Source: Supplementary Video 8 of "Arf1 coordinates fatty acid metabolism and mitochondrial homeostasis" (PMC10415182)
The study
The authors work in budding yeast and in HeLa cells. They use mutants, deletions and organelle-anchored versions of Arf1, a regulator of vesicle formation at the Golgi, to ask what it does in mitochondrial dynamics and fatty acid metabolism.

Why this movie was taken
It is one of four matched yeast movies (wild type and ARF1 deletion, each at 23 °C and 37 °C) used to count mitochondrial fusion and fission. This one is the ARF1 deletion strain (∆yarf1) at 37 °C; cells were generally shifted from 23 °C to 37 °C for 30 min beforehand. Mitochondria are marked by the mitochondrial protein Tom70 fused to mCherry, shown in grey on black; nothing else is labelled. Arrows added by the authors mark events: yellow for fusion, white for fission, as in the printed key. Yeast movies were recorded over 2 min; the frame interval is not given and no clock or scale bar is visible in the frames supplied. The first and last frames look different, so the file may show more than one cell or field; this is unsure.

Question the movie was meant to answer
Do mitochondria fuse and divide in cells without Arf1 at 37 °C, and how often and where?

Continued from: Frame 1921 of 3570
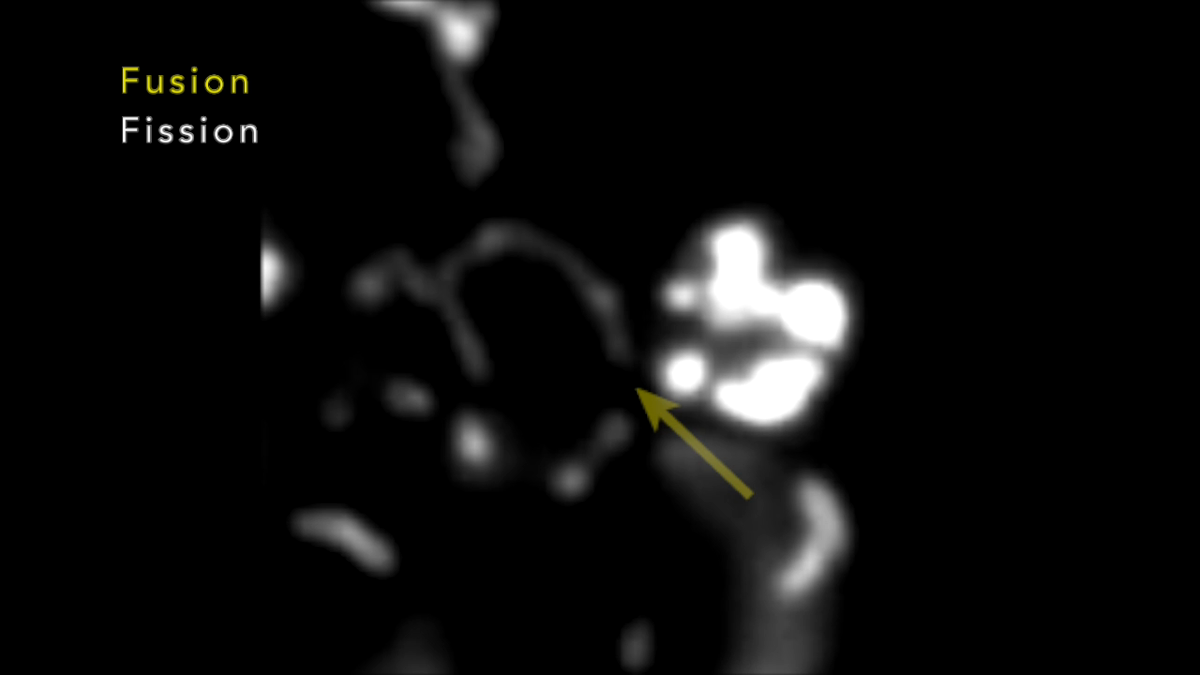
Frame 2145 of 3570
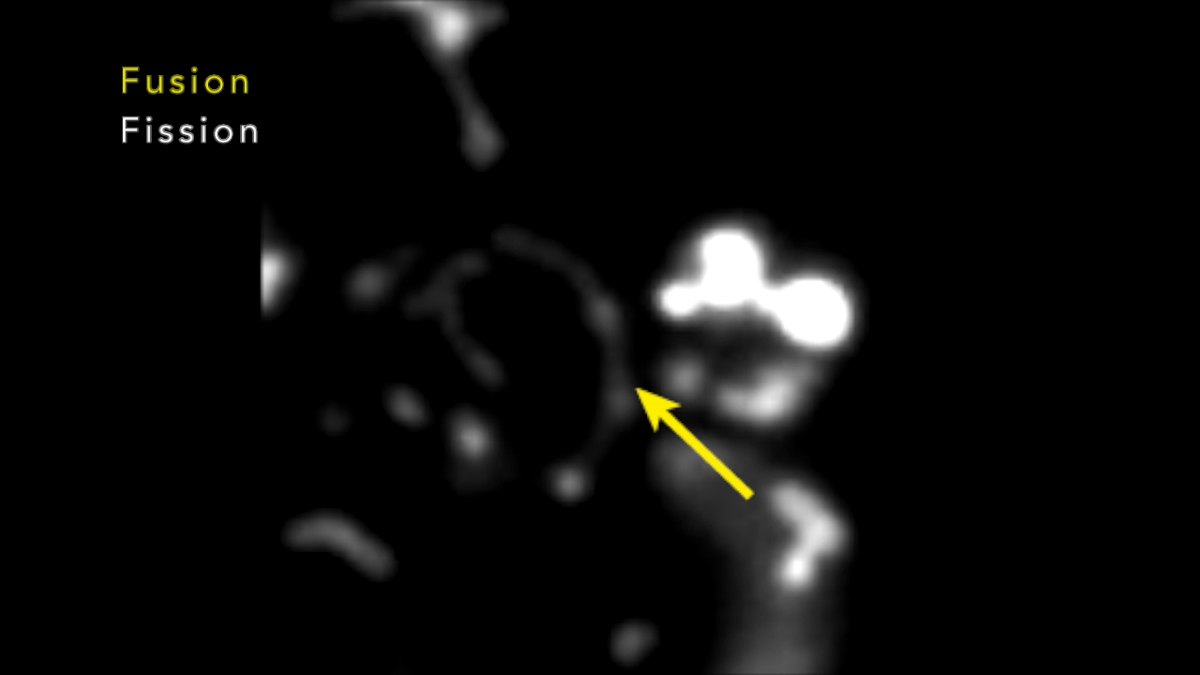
The far arm of the arch now joins the two-lobed mitochondrion end to end at the fusion mark. For most of the interval the arm's tip only wavers. The nearer lobe then advances toward it over about three recorded images while the outer lobe stays put on a thinned neck; the gap closes in one image, and the lobe keeps moving the same way afterwards. The fragment therefore seems to be stretched from an anchored end, perhaps by actin or an ER contact, bringing the tips close enough for Fzo1 to dock them. Focus drift alone would not easily explain that shift.

The crest is still intact when the tips join. It thins to a fine neck in the next recorded image and is barely detectable by the end, with no fission mark in this pass. Fusion therefore comes first here. Tension along the arm as it reaches its new partner could help to break the crest. In mammalian cells fusion and fission machineries gather at shared ER contacts (PMC9725753), but one such contact would not easily act at two sites at either end of an arm. One pair cannot separate a causal link from coincidence, and as a replay it does not add to the event count.

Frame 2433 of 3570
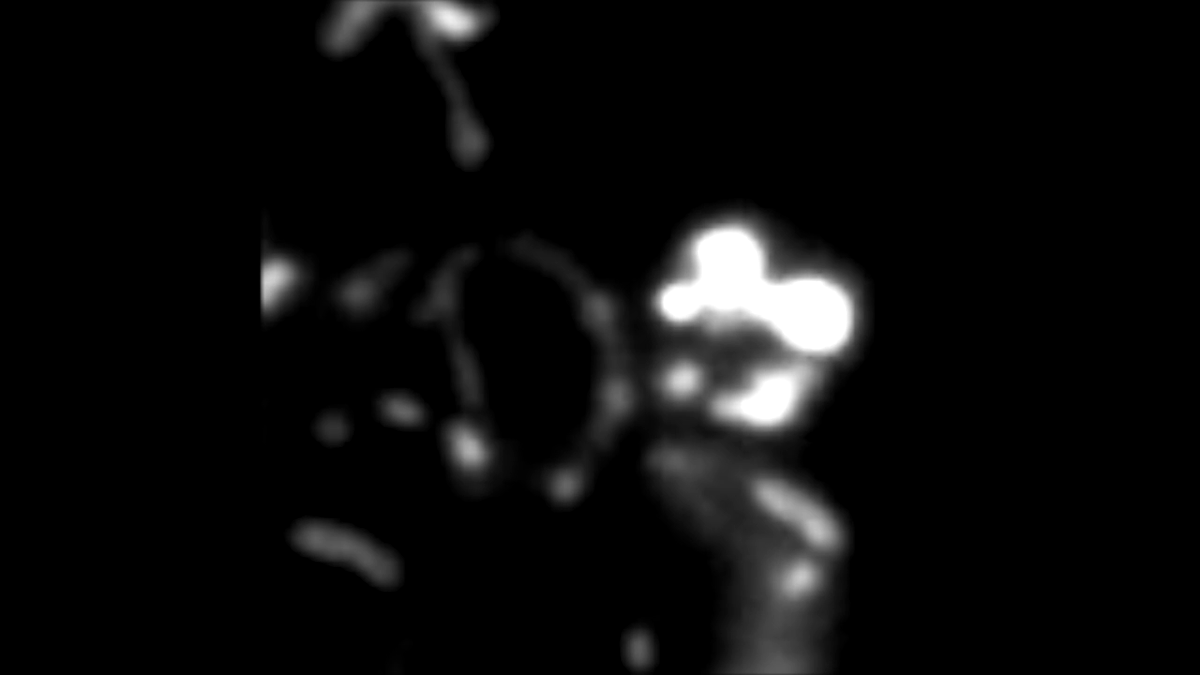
The fused far arm of the arch holds: from the swelling at the join to the rounded outer lobe, Tom70 stays continuous, though thinner and fainter along the neck. The swelling brightens and spreads by turns without moving away, so membrane there is probably settling rather than pulling apart. The last trace of the crest link goes at the start of the interval, and the arch then stays cut with its thin ends still close.

The arch's other arm, on the junction side, again straightens and lengthens, and over roughly the last third of the interval its tip repeatedly meets or nearly meets the small bright mitochondrion just beyond it. Tom70 between them strengthens and weakens by turns. This could be docking or the start of an unmarked fusion, but tips wavering against each other, or overlap in depth, would look the same.

In the bright neighbour, the kinked tubule again resolves into a rod and a round body that stay apart, repeating the possible fission seen on the first pass; the body then dims, so tilting out of focus remains possible. With the replay apparently ending, this cell's marked tally stays at one fusion and one fission.

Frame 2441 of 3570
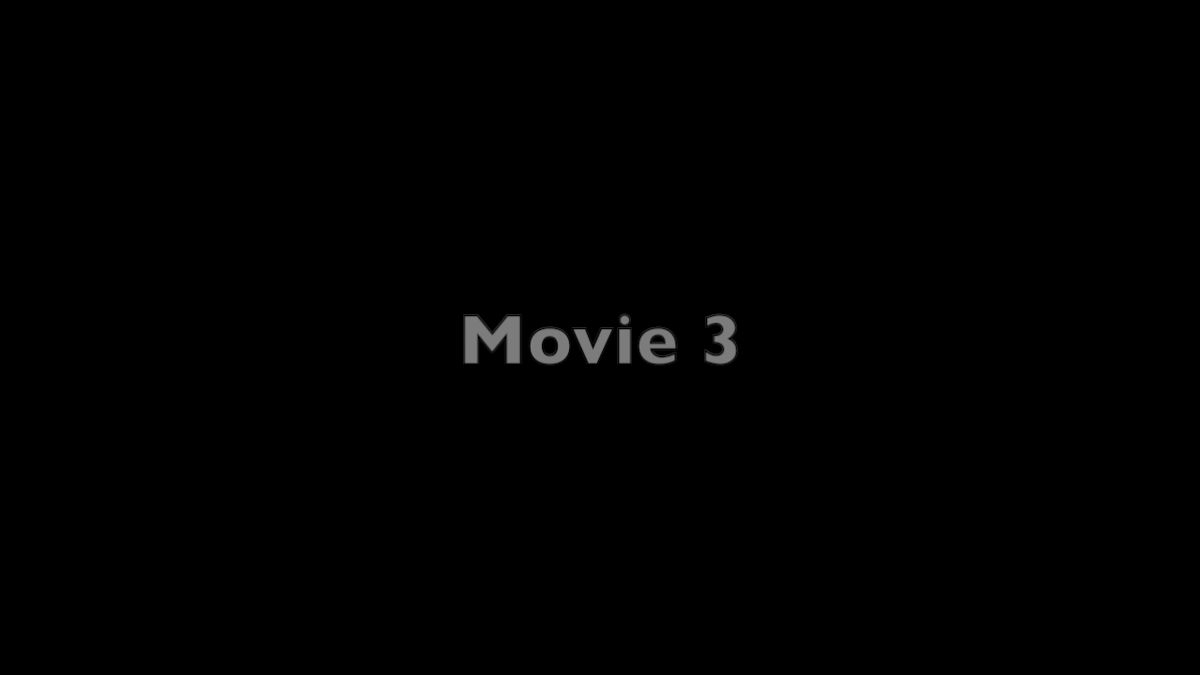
The second recording of cells lacking Arf1 ends here and a title card announces a third, so the disappearance of every mitochondrion is an edit and says nothing about the cells. The last view still has the arch cut at its crest and its far arm continuous with its new partner, so within this short record neither change visibly reversed. The late contact between the other arm and the small bright mitochondrion stays unresolved: without later views, docking, fusion and overlap in depth cannot be told apart.

Across the two recordings, the marked tally is two fusions and two fissions, counting each replayed event once. That supports both processes continuing without Arf1 at 37 °C. These clips were probably chosen because they contain events, however, so they cannot give a rate; that needs counts from many cells alongside the matched wild type.

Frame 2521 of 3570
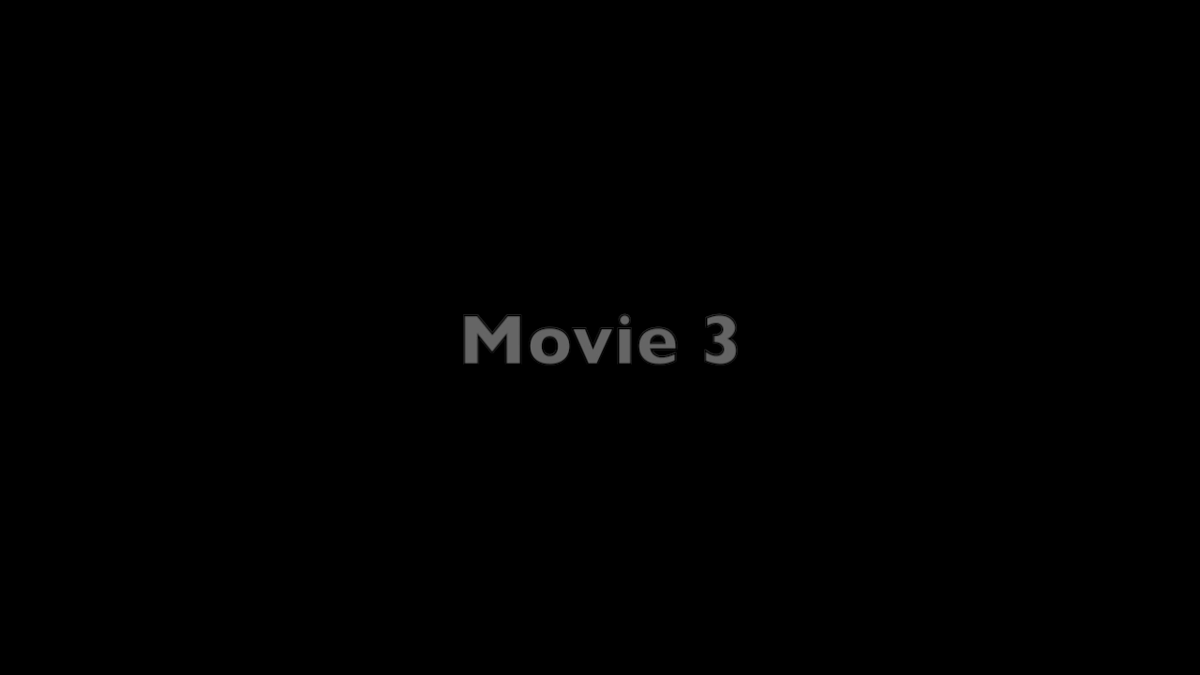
No mitochondria are in view during this interval, only the title card for the third recording, so nothing new can be said about fusion or fission without Arf1, and the tally stays at two of each. The next view should be read as a fresh starting arrangement, with no continuity from the arched tubule of the second recording.

The third recording can test what the first two suggested. In both, a fusion and a fission involved the same tubule, at one contact site in the first and at two sites along the arch in the second, where they came almost together. If the pairing recurs, coupling through tension or shared ER contacts becomes more plausible, although clips chosen for their events would favour such pairs anyway.

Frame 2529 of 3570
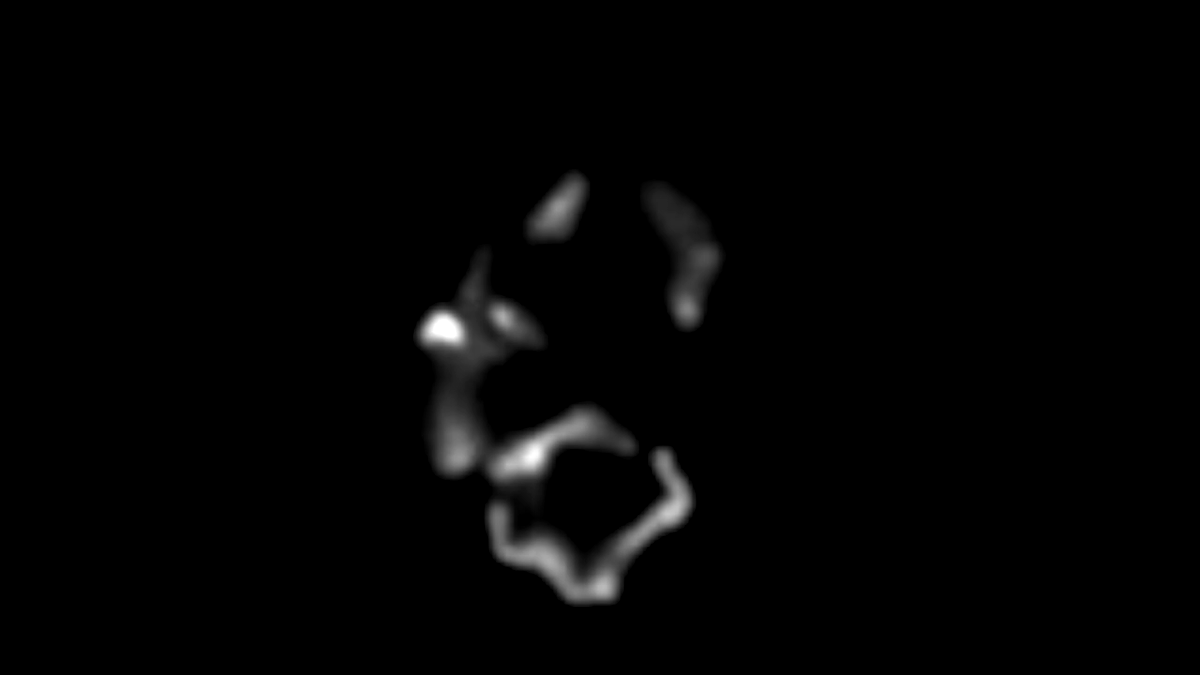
Cells lacking Arf1 again contain long tubules alongside short pieces in this third recording, so its start is a new arrangement rather than remodelling. A long, kinked tubule and a shorter one facing it nearly close a ring, probably following the cortex of one cell or bud, although the cell outline is unlabelled. Two narrow gaps separate their ends. At one, the shorter tubule tapers toward a blunt tip; at the other, faint Tom70 signal beside a bright swelling leaves room for a thin or out-of-focus bridge.

Such facing ends could be products of earlier Dnm1 scission or partners close enough for Fzo1 to dock, and a single arrangement cannot tell these apart. No event is marked yet. The other pieces, including a very bright compact body beside dimmer, broader tubules, may lie at other depths or in a neighbouring cell, so their separation is not good evidence of fragmentation.

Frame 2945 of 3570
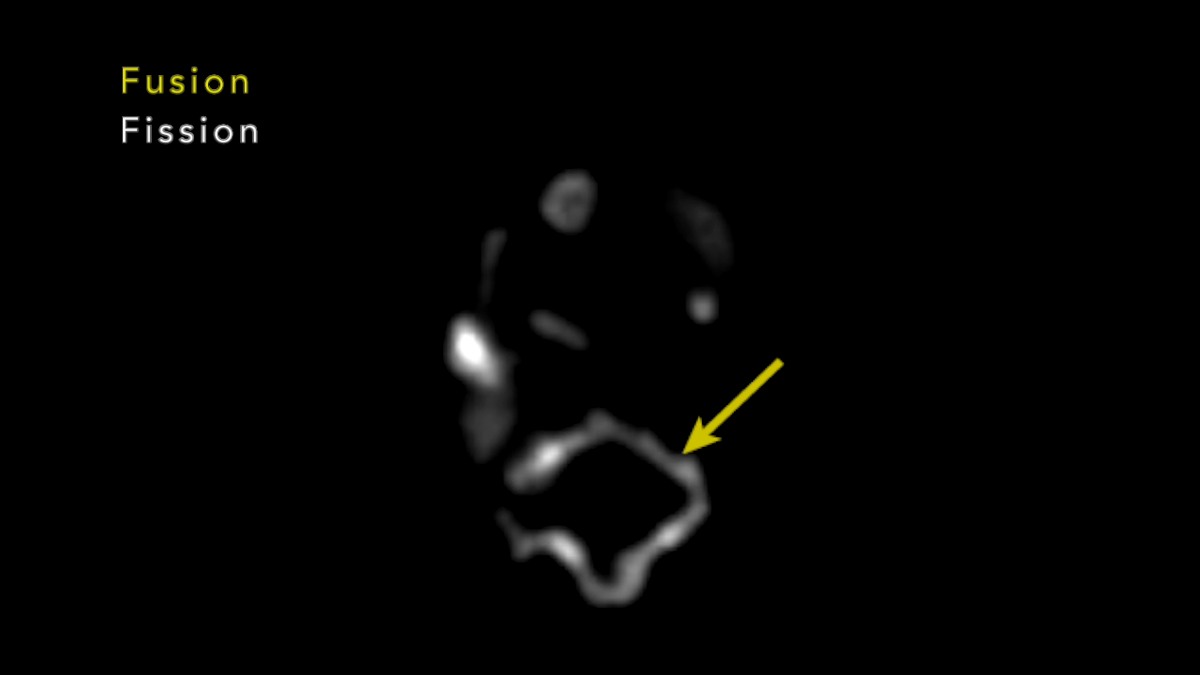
Two mitochondria join end to end at the fusion mark, a third marked fusion without Arf1. Their tips meet more than once. Well before the mark, the shorter tubule's tip abuts the long tubule's free end for about two recorded images and withdraws; under the mark, a very faint thread spans the gap once and is lost; then a firm bridge forms in one step and persists. Repeated contact before a lasting join fits tips that touch or dock before Fzo1 completes outer-membrane fusion, although two blurred ends lying close could mimic the first contact. Tom70 cannot show inner-membrane fusion.

At the opposite gap, the faint signal beside the swelling forms a bridge to the long tubule for most of the interval, then disappears about two recorded images before the marked gap closes. The two may therefore already have been linked and swapped one connection for another, but the loss is unmarked and could be focus drift. Later the swelling's end meets the long tubule's own tip for one image, briefly completing a ring.

Elsewhere a dim tubule's link to its end bead fades away, a possible unmarked fission or a neck leaving focus. A nearby rod with a tail bends the tail round into its body and becomes a ring with a dim centre, which looks more like curling than simple swelling.

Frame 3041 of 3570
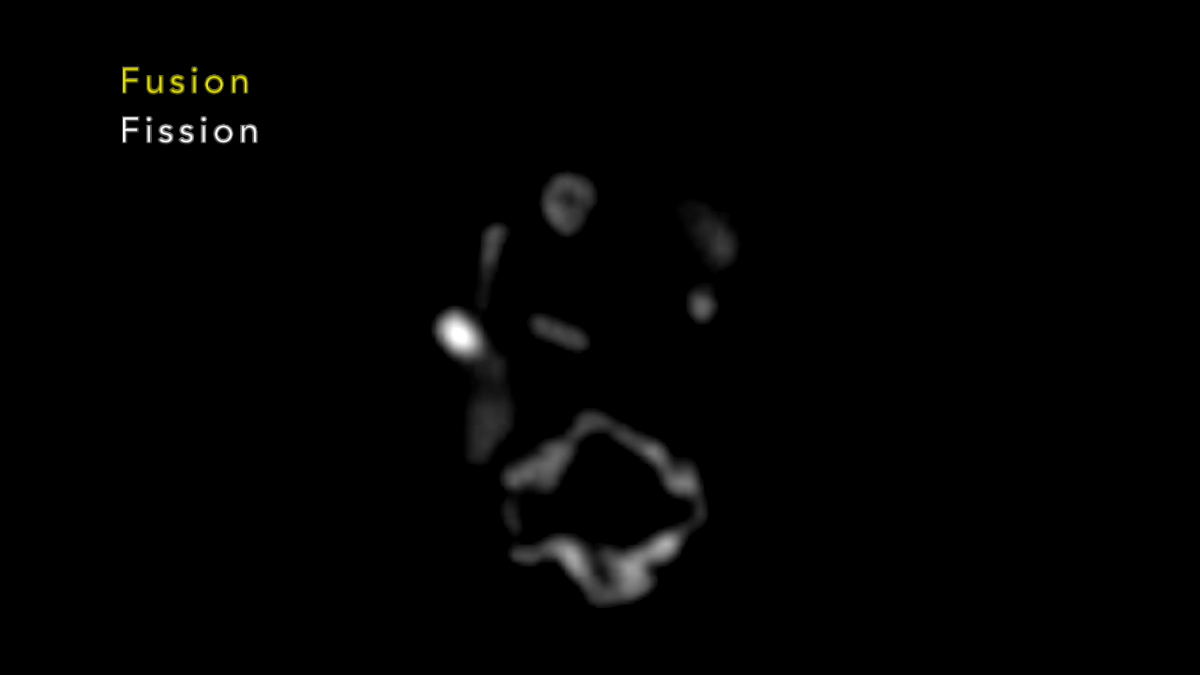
The new join holds without Arf1: as the fusion mark fades, Tom70 stays continuous across the former gap in every view. That favours true outer-membrane fusion over a brief touch. Membrane keeps redistributing along the joined tubule: late on, a swelling gathers close to the join while the neighbouring bend narrows to a thin neck. This could be an early constriction, but it is not a cut, and bending out of focus would also thin it.

At the opposite gap, the long tubule's faint tip touches the swelling's end for about one recorded image, briefly closing the ring, and then withdraws. This contact did not become a lasting join; perhaps Fzo1 did not dock the tips, or they lay at different depths. At the very end the tip appears as a dim sliver separated from both ends. Dnm1 may have released a small piece, or its neck may be too faint to see; no fission is marked and only one view shows it.

The long tubule's deep bend also thickens into a small loop with a dim centre, probably by folding. The rounded mitochondrion elsewhere now has a clearer rim, fitting a curled tubule or a swollen organelle outlined by outer-membrane Tom70.

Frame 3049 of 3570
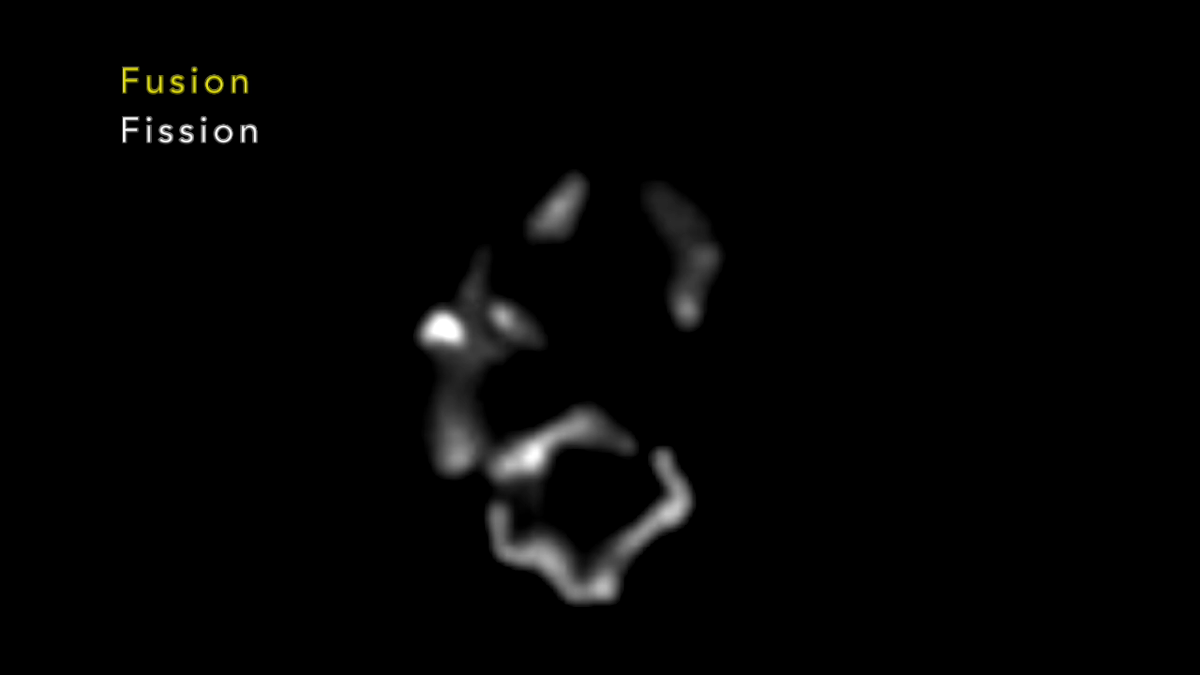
The mitochondria probably did not remodel here. In a single step the joined tubule parts at the marked fusion site, the rounded mitochondrion becomes a rod, the end bead regains its dim tubule, and the loop in the deep bend opens out. This is the arrangement the third recording began with, so a replay has started. The reopened gap is not a fission, and the first fusion should not be counted again.

Seeing start and finish together does help with the sliver at the opposite gap. At the start the long tubule turns up there in a continuous arm pointing at the swelling, and the sliver lay along this same path. It was therefore probably part of that arm, either cut off by Dnm1 or still attached through a neck too faint to see. Tom70 was dimmer in most of these mitochondria by the end, through bleaching or focus drift, so a thin neck could easily have been lost from view.

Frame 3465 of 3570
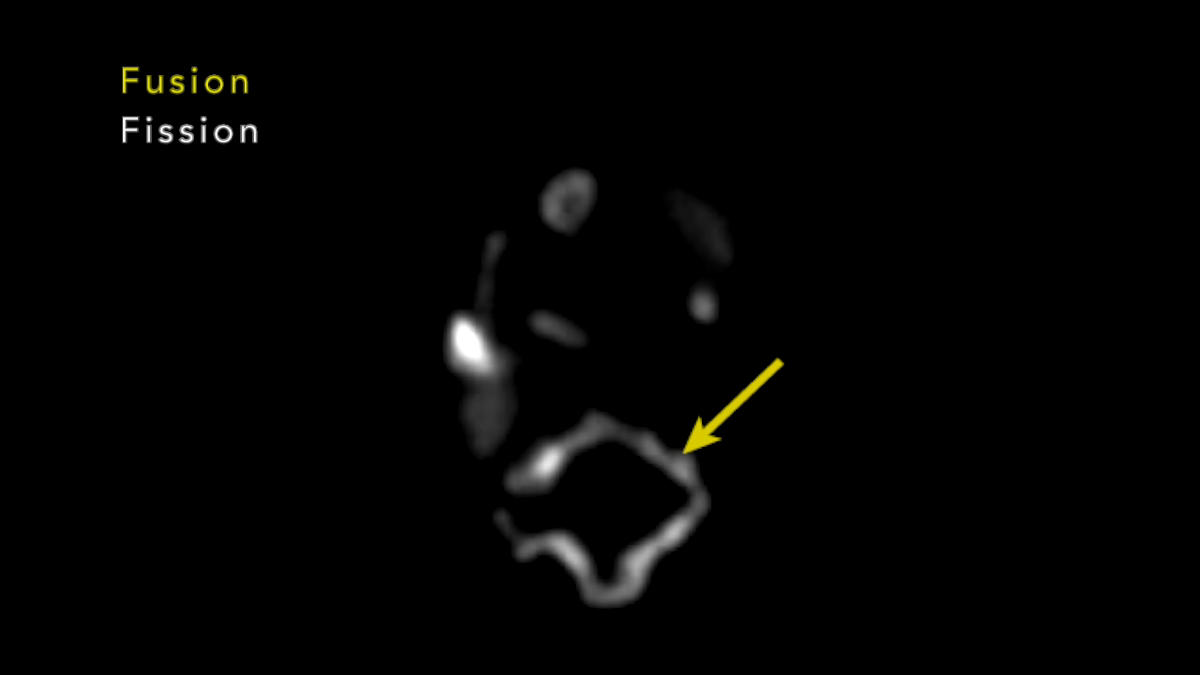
Mitochondria lacking Arf1 join end to end at the marked site, in the order already described, so this replay adds no event to the tally. The shorter tubule's tip again abuts the long tubule's free end early, withdraws, and only later spans the gap for good. The early contact is unmarked, so the authors evidently did not count it; a touch without fusion, a very brief fusion or two close, blurred ends would all look like this. The lasting link is thin and later thicker, probably because membrane flows in through the join, as expected after Fzo1-mediated outer-membrane fusion.

At the opposite gap, the bridge runs from the swelling to the side of the long tubule, beside the tubule's own tip. It is visible for most of the time before the join, but fades before the marked gap closes, so the completed join did not pull it apart; earlier scission and focus drift remain possible. The tubule's own tip then meets the swelling for about one recorded image and parts again. Afterwards it thins but is still attached by a narrow neck, so the later sliver more probably comes from this tip than from the bridge. Whether Dnm1 cut the neck stays unresolved.

The end bead again loses its link to the dimming tubule, without a fission mark.

